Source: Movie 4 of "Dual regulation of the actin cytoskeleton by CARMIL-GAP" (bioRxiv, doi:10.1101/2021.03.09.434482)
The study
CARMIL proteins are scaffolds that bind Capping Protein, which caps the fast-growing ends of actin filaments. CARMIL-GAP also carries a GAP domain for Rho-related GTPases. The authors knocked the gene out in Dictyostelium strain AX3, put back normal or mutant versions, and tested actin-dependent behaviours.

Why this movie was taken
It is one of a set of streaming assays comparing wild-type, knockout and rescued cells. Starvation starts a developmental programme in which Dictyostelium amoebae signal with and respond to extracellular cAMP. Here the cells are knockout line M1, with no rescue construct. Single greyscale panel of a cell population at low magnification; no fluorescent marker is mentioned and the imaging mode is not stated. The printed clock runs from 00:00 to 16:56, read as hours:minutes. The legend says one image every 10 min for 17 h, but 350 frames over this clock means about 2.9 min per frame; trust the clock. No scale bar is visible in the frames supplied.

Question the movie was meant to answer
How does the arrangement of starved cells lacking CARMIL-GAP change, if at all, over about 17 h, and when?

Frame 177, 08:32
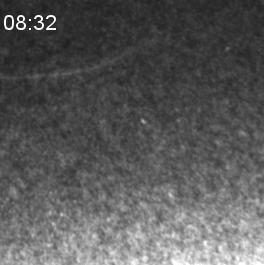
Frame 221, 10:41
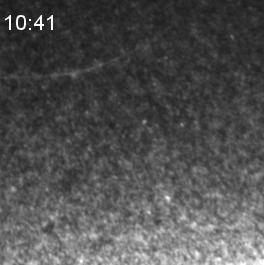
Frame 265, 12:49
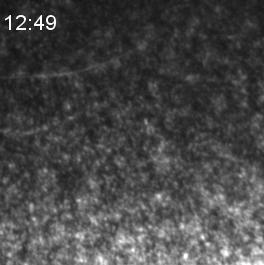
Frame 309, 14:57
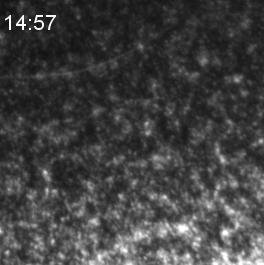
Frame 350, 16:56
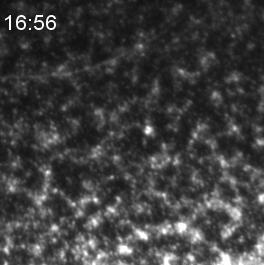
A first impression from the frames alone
M1 cells pulse in synchrony for about 10 h without building a stream-fed territory. Seen: brightness measurements in the earlier notes found synchronous 2-4% pulsing from about 06:30 to the end, while the sheets show no converging streams or dominant mound. Established: such density waves usually report cAMP-driven shape change, and wild-type cells turn relay into streaming within a few hours. Inference: losing CARMIL-GAP may uncouple relay and the shape response from persistent directed movement, perhaps because a Rac stays active and protrusions are poorly polarised. Weak wave amplitude, poor adhesion or loss of coherent wave direction could give the same result. The pulses are too weak to confirm by eye in the sheets.

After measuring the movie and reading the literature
Cells without CARMIL-GAP send waves but never stream
In one film of starved amoebae lacking CARMIL-GAP, travelling waves of brightness crossed the lawn for about nine hours without streams forming, and the waves may have become slower with time, when wild-type waves are known to become faster.

What the movie cannot test comes first: cAMP, Rac activity, single-cell steps, and the exact period, because frames are 2.9 min apart. There is one movie per genotype.

Starved Dictyostelium lawns normally carry cAMP waves, seen as faint bands, before cells stream. The M1 knockout lawn carries such waves too (1 of 1 movie). Local brightness is quiet for six hours, then periodic: 14 times baseline power at 7.6 h, 57 times at 14.6 h, at 2-4% amplitude. The modulation is not synchronous; bands about a millimetre apart travel, which excludes a flickering lamp. No stream or dominant centre forms, only clumps and short chains from about 10 h. Waves without streams occur in both non-streaming movies, M1 and the GAP-mutant rescue; wild type and the CPI mutant have waves and stream. The fully rescued movie is too flickery to test.

In M1 the apparent period lengthens from 5.9 to 13.2 min, but sampling could turn quickening, 5.9 to 3.7 min, into the same record. Cells drift toward the wave source, so drift should oppose true waves and agree with aliased ones. The CPI mutant opposes (-0.90), and dropping two frames in three flips it in 9 of 9 runs. Wild type agrees (+0.53): it is aliased, with a true period near 5 min. M1 opposes weakly: -0.31, 7 of 8 independent windows, p = 0.02; -0.18 without mean drift; about zero for mismatched times. The GAP mutant opposes in 11 of 11 (-0.34 demeaned). Against this, source-sink geometry was undecided, one M1 window disagrees, and a still faster alias cannot be excluded. I put real slowing in M1 at about 60%.

The first reader's uncoupling is only partly supported. M1 texture moves at roughly a quarter of wild-type drift, yet up-wave. The paper already shows slow, round knockout cells and CAR1 present. Poor movement in a field without a fixed centre explains the picture; why either arises is untested.

The paper reports the missing streams and small aggregates, not waves or periods, in the passages and figures examined. The nearest work shows wild-type waves becoming more frequent and so driving collective migration; actin inhibition lengthens the period. What remains new is hours of waves without streams in a CARMIL-GAP null, perhaps slowing. The CPI mutant, which streams at an unresolved apparent 13.9 min, warns against making slow waves the cause.

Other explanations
(1) Aliased quickening, 5.9 to 3.7 min, ~33%. For: published wild-type quickening and ordinary speeds of about 230-280 um/min. Against: drift sign in M1 and GAP mutant. The M1 effect is small (-0.18 to -0.31) and window c185 goes the other way (+0.11).
(2) Higher alias (1+f), about 2.0 to 2.4 min, ~7%. The direction test cannot exclude it; needs about 430-590 um/min. For the CPI mutant the same choice, 13.9 min at 40 um/min or 2.4 min at 230 um/min, is open.
(3) Lamp, focus or compression pulsing: rejected by moving bands, smooth chirp and quiet first 6 h.
(4) Developmental delay: contributes (onset 7.5 h against about 3 h in WT by movie clock), but M1 then has about 9 h and the GAP mutant about 17 h of waves without streams.
(5) Slow motility alone with normal relay: viable, paper gives about 45% of WT speed.
(6) Weak adhesion, or density differences: not tested.
(7) Solitons of non-chemotactic mutants (about 20 um/min, compact arcs): unlikely; bands here are mm-spaced and faster.

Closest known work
Nearest, PMC10027319 (opened, passages): wild-type cAMP waves become more frequent, to one per 3-4 min, slower and thinner, and this drives collective migration, sustained below 4.5 min. Left as new: waves persisting for hours in a CARMIL-GAP null without streams, and possibly slowing. 
PMC4938087 (opened, passages): latrunculin or strong adhesion lengthens wave period and weakens relay, dark-field assay. Same link of actin to period; a drug, not a Rac GAP/capping regulator. 
PMC4164351 (opened, passages): stlA null, delayed small territories, weak relay; no wave recording in passages read. 
PMC1914345 (opened, passages): RacGEF GxcDD null, broken streams, cAMP chemotaxis retained; no waves in passages read. 
PMC3725511 (opened, most of text): non-chemotactic mutants make soliton arcs needing cAMP-signalling genes but not extracellular cAMP. 
PMC6478855 (abstract only): waves in multicellular stages. 
PMC9270954 (opened, passages): the published source paper.

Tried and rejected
Measurements that went against or failed to support the reading: M1 window c185 has the wrong sign (+0.11); first test at c190 gave +0.04; demeaned drift in that first test was near zero in several M1 windows (c235 -0.00). Source/sink topology undecided in M1 (0.54 sink, 0.61 source) and GAP mutant (0.44, 0.47); singularity test null in M1, GAP mutant and WT. Frames 284-299 contain rings that seem both to grow and to collapse. GAP-mutant raw drift also opposes waves from the wrong times (-0.38), so its raw -0.74 is inflated and only the demeaned value counts; its static marks could not be tracked cleanly. Sign-flip p in the CPI control is limited by 3 windows (0.26), though all are below -0.8. Successive windows may still share a slow pattern, so p = 0.02 is optimistic. Every-third-frame M1 also flips (+0.18 to +0.34, 9/9): this validates the method, not the alias order. Nyquist kymographs did not show the crossing direction in M1. Whole-field mean is a poor pulse signal. Movie 5 unusable. WT early windows near the sampling limit gave mixed signs (c75 +0.24, c90 -0.28, c100 -0.11, c106 +0.04), so the WT alias rests on frames 110-126, where stream movement also begins.

